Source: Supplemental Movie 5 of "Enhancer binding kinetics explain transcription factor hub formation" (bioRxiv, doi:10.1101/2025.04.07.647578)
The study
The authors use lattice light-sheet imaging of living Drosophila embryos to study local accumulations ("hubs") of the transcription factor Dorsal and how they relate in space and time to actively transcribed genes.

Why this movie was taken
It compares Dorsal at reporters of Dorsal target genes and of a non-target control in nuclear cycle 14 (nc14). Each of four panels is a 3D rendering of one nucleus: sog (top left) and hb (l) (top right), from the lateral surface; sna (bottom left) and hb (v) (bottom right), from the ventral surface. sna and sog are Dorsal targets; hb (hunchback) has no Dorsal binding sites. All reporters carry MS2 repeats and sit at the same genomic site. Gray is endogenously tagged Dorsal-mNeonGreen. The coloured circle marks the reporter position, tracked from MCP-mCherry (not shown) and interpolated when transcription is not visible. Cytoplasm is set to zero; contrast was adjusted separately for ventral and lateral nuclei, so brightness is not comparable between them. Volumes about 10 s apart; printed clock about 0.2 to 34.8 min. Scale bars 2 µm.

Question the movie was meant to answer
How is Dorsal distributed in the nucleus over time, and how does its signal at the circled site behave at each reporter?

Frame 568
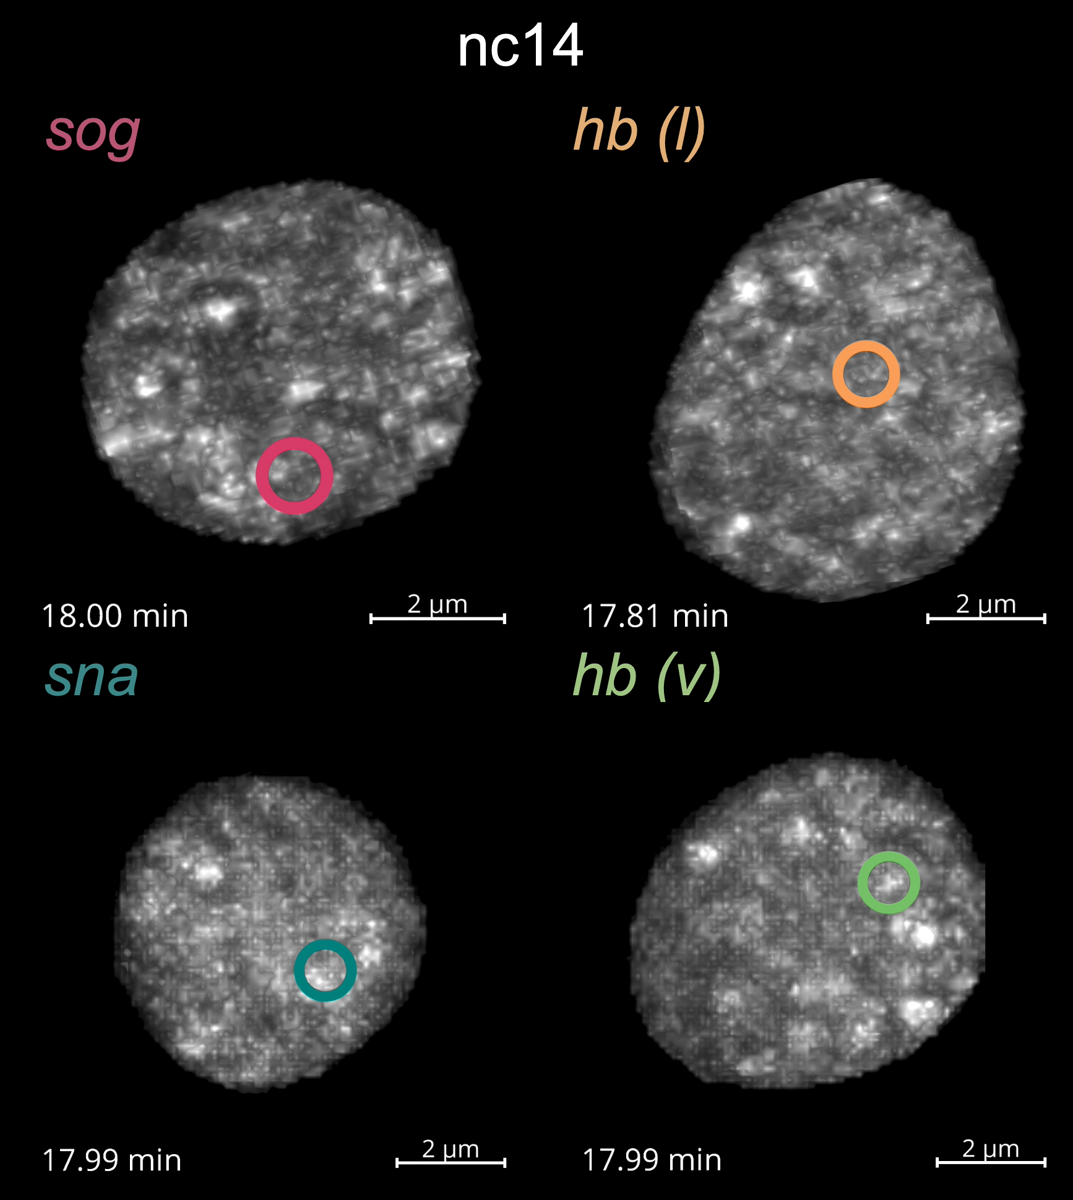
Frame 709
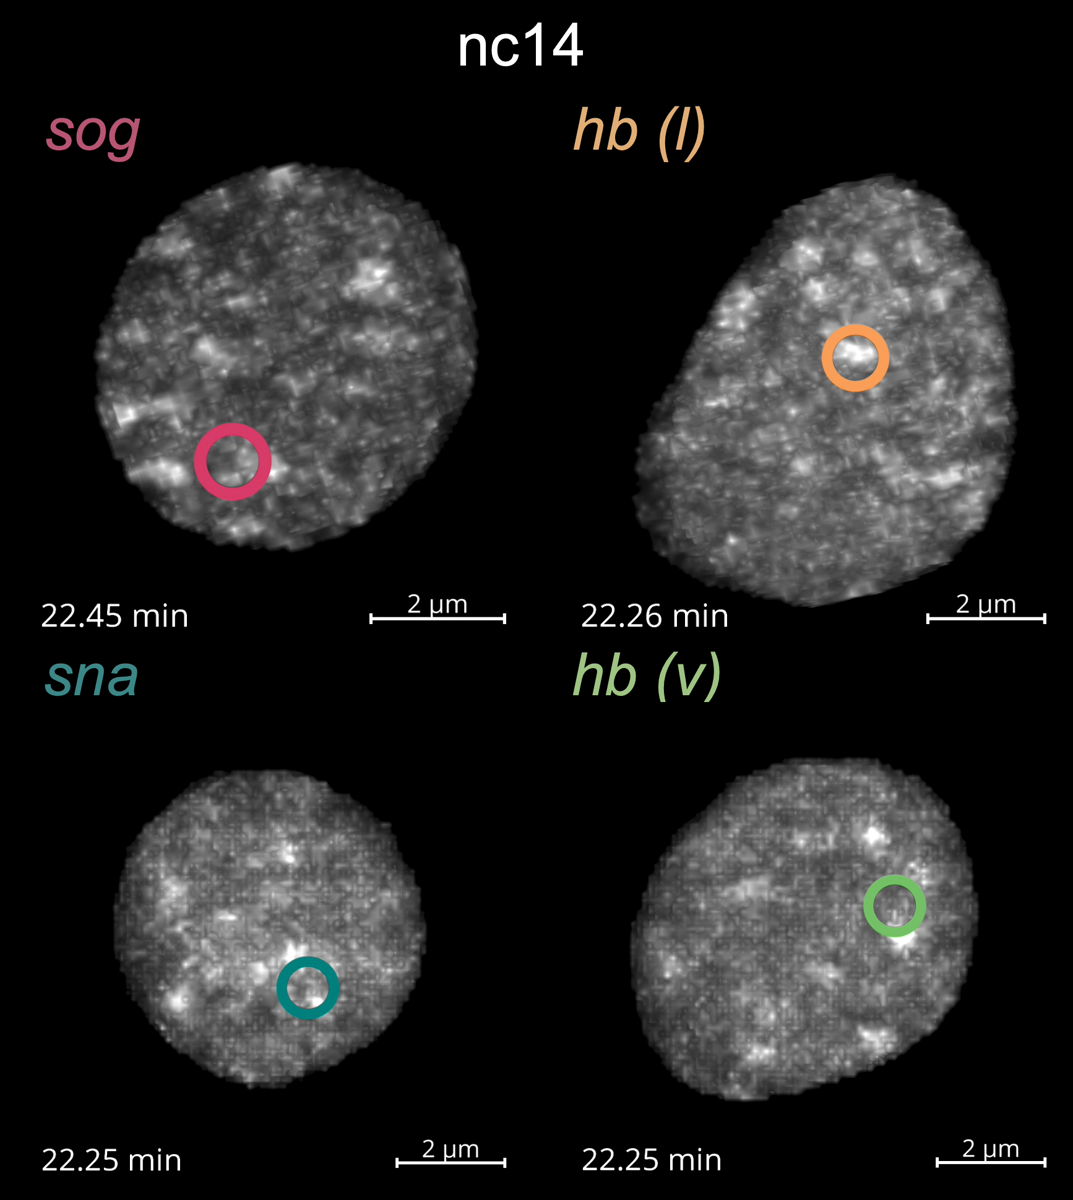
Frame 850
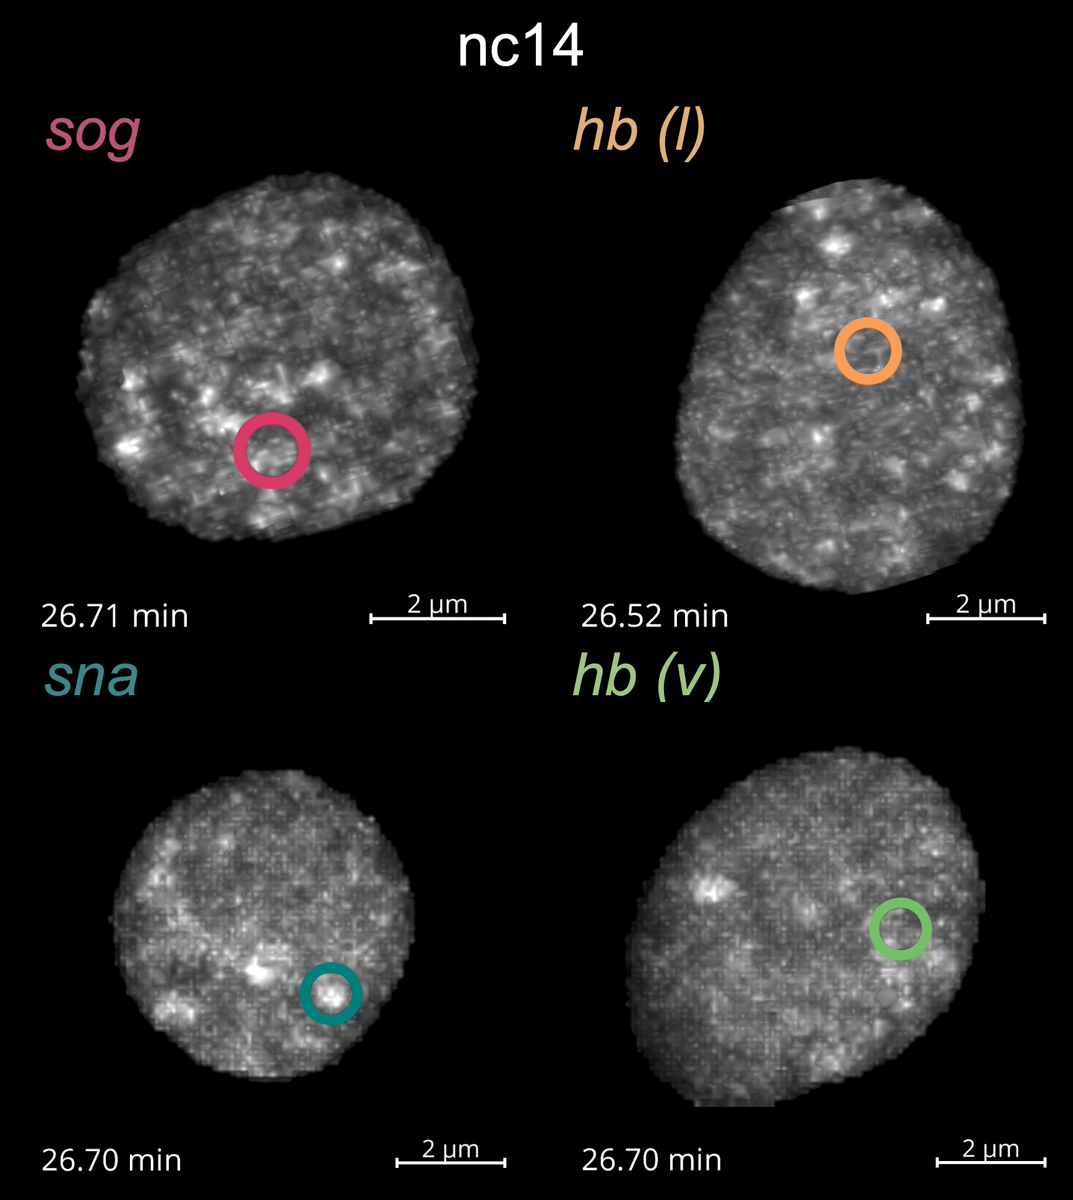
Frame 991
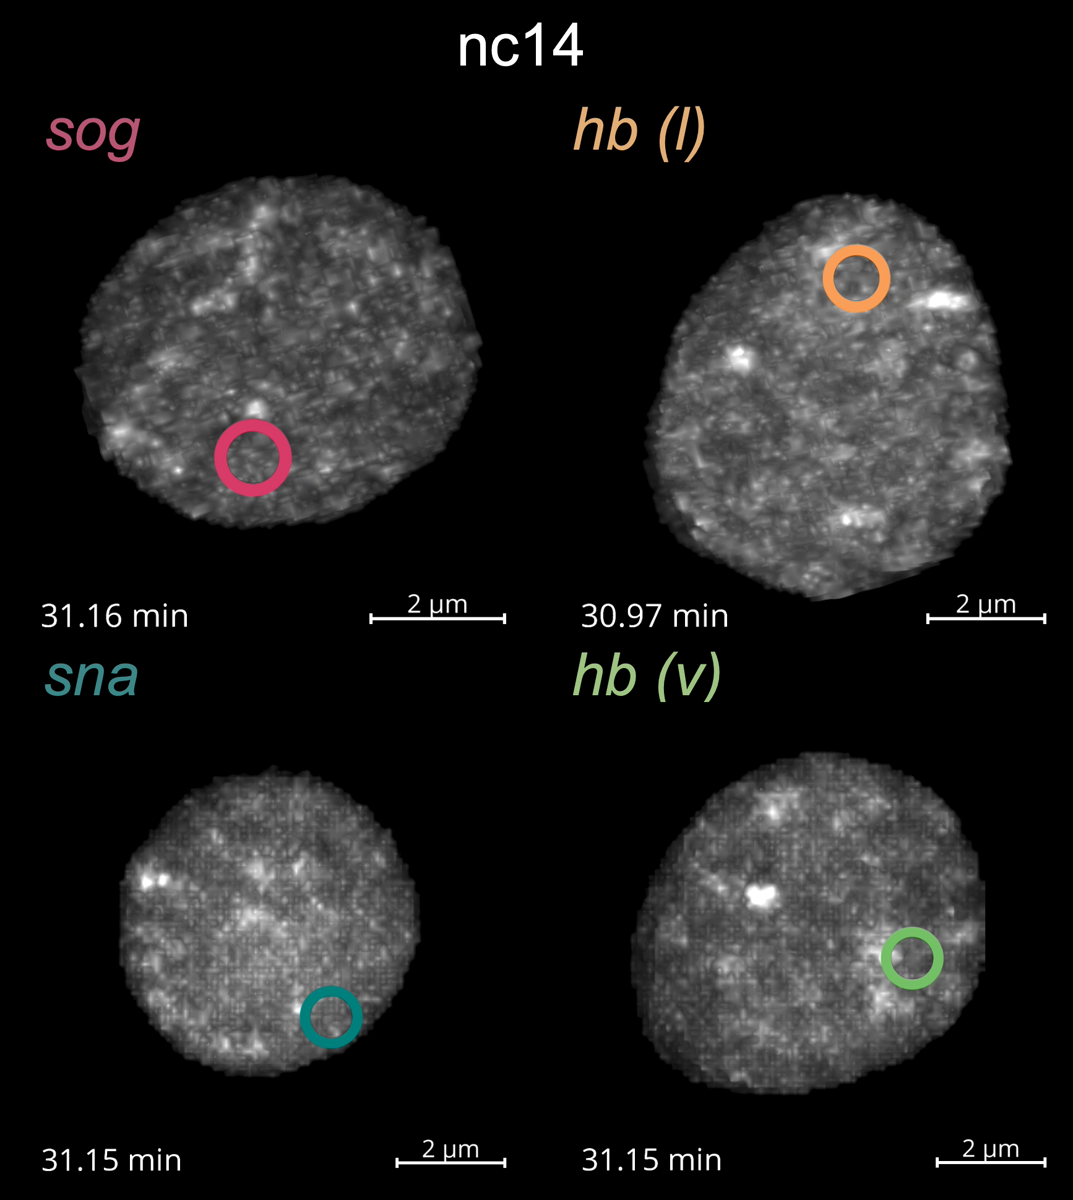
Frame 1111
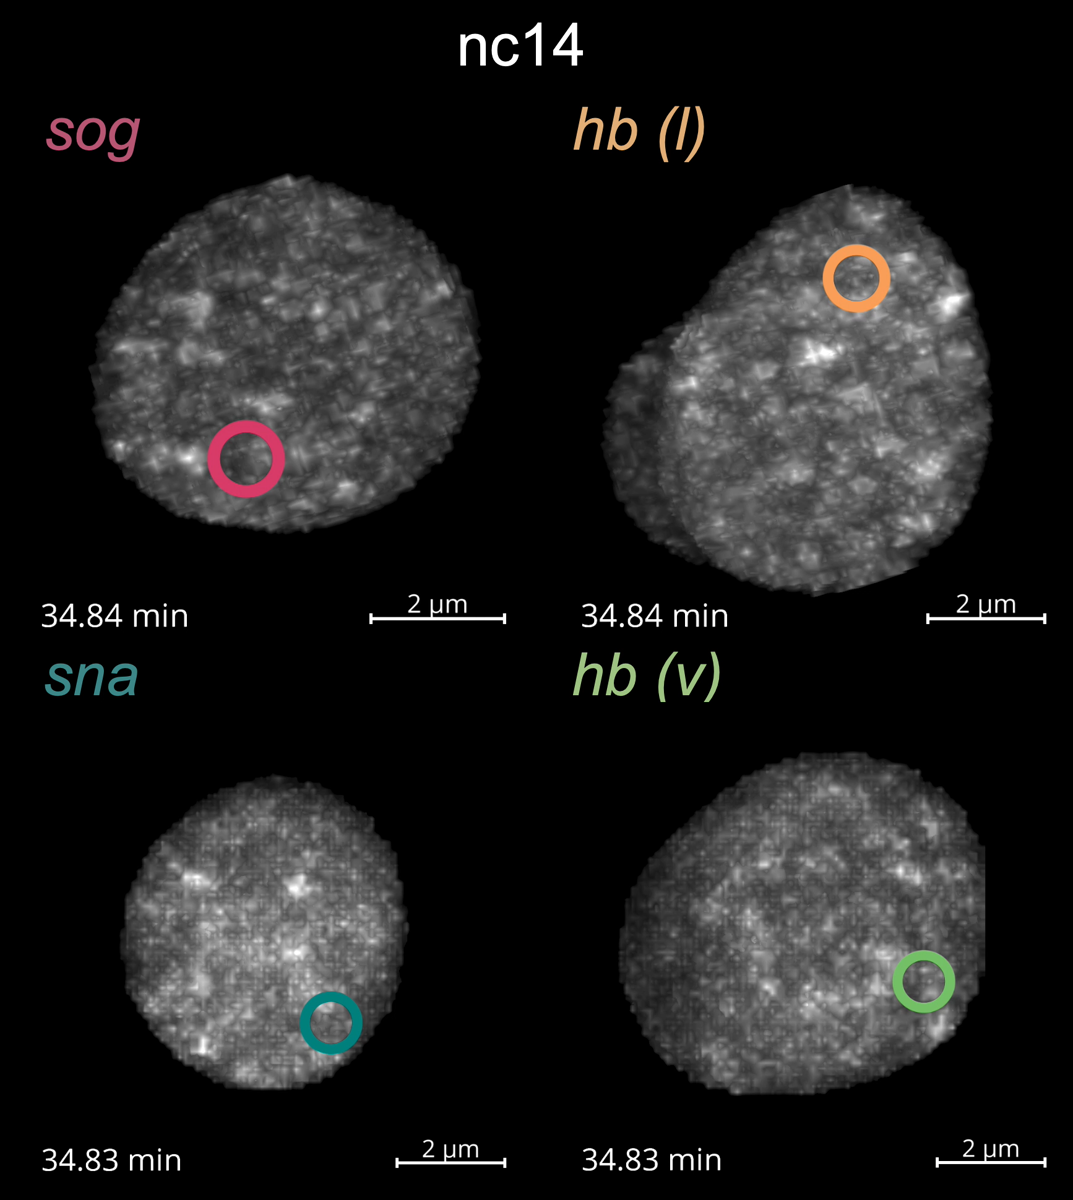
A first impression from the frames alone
Dorsal association of nearly 13 min at sna ends within one volume, while patches elsewhere in the nucleus remain. Seen: the sna site is raised in nearly every volume from about 14 min, holds a compact central focus at 26.70 min and has lost it at 26.90 min; only weaker, off-centre signal returns. Other patches remain in the same nucleus and are prominent around 29.8 min, so this is local loss rather than a general fall in nuclear Dorsal. From the notes on the companion MCP recording, the transcription spot outlasts the drop by under a minute. Inference: an all-or-none loss suggests the site switches state (Snail repression, enhancer closing, or loss of a cooperative cluster) rather than thinning gradually. The gene could also have moved away from a neighbouring patch.

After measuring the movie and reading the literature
Dorsal flickers away from a snail reporter
In one fly-embryo nucleus, a patch of the gene activator Dorsal that had sat on a snail reporter for about 13 minutes dropped away between two images about 12 seconds apart, but came back to its earlier peak brightness about 35 seconds later and flickered as it faded, so the movie does not show a clean off switch.

What is untested comes first. No opened movie carries a DNA label, removes Snail or reads enhancer opening, and only one event in one nucleus is available with both Dorsal and transcription. Cause cannot be assigned.

The first reader saw Dorsal sit on a snail reporter for nearly 13 minutes, vanish in one volume and return only weakly. The long association and sharp drop hold; the ending, on which the switch idea rests, does not.

From 13.5 to 26.7 min Dorsal at the ring averages 1.6 times the nuclear mean, then falls from 1.86 to 1.15 between 26.70 and 26.90 min while nuclear Dorsal and patches elsewhere barely change. It is not an edge effect, and no patch of the former brightness lies within 1.1 µm.

Tracking can be checked: Supplemental Movie 6, labelled sog, is the MCP channel of this sna nucleus (ring paths r>0.9999). At 26.90 and 27.09 min, two volumes, the transcription spot is bright and in the ring while Dorsal is low. It weakens at 27.29 and is near background by 27.9 min, after which the ring is not independently supported, a limit the authors state.

But Dorsal returns at 27.48 and 27.67 min with pixels as bright as before, slightly off centre, and again at 28.45 and 28.84 min. By the paper's rule, applied to this projection, the episode lasts to 28.45 min. Drops of at least 0.55 occur 5 times here and 3-4 times in each other panel.

Some measurements lean the other way. A step at 27.9 min fits better than a ramp, clearly in one fit and marginally in another; simulated steps give such a drop more often than ramps (24% against 10-12%); and endogenous sna favours a step at 22 min. The sna nucleus of Movie S9 shows none: 1 of 2 repeats. A smaller step-like fall also appears in sog, so late falls are not special to sna.

A possible lead, that Dorsal leaves before transcription ends, was tested and weakened. Only 1 of 2 MCP episode ends follows a Dorsal drop, and Dorsal is low in 33 of 100 strongly transcribing volumes, mostly before 13.5 min.

The paper plots durations of such episodes and the late loss of enrichment, and simulates long episodes from binding kinetics. The published version is the nearest work. What is left as new is one aligned record of how one episode ends.

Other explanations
1. True switch off (Snail repression, enhancer closure, cooperative collapse), about 12%. For: abrupt, local, step slightly favoured by BIC. Against: bright returns at 27.48 and 27.67 min. Mechanism untested in any opened movie.
2. Gene and patch part company, or the ring is misplaced, as cause of the late low level, about 13%. For: ring moves about 0.32 µm at 26.90; MCP gone by 27.9. Against for 26.90-27.09: MCP in ring, no patch of the former brightness within 1.1 µm.
3. Nuclear Dorsal fall or bleaching, about 5%. Against: slow nuclear mean, bright patches remain; Fig. 1D and 1I show ventral nuclear and hub intensity nearly flat at 15-40 min.
4. Overlap in depth, about 5%. Dorsal depth is not shown; 13 min of centring on the ring argues against it.

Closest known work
Nearest: PMC13651869, published version of the source (opened by keyword): same reporters, episode durations and tracking caveat; differs in having no hit for abrupt loss or cessation.
PMC12026892, v1 preprint (opened): hubs at sna remain 23.16 min on average after burst start; not the shape of their loss.
PMC10415302 (opened): Zelda clusters fade as RNAPII clusters grow; different factor, early interphase.
PMC6307861 (opened): Bicoid and Zelda hubs visit active hb transiently; no 13 min association.
PMC12135202 (opened): Snail counters Dorsal input at the proximal snail enhancer in fixed embryos; no hub imaging.
PMC12947891 (opened by keyword, no match). PMC11993255 (title and opening only).
Left as new: one aligned Dorsal and MCP record of how one long sna episode ends.

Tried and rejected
All-or-none loss: rejected by the bright returns. Tracking loss as cause of the first drop: rejected by Movie S6. Patch displaced but still as bright within 1.1 µm: not found. Edge thinning: rejected by edge-matched ratio. Dorsal drop as a general predictor of transcription ending: 1 of 2 ends, and many low-Dorsal volumes with strong MCP. Lower-left patch as a steady internal reference: above the 95th percentile of random tracks in 82% of volumes at 26.8-30 min but 40% at 20-26.8, so dropped. Step against ramp: not settled. First measurement crashed on memory, redone in a check.

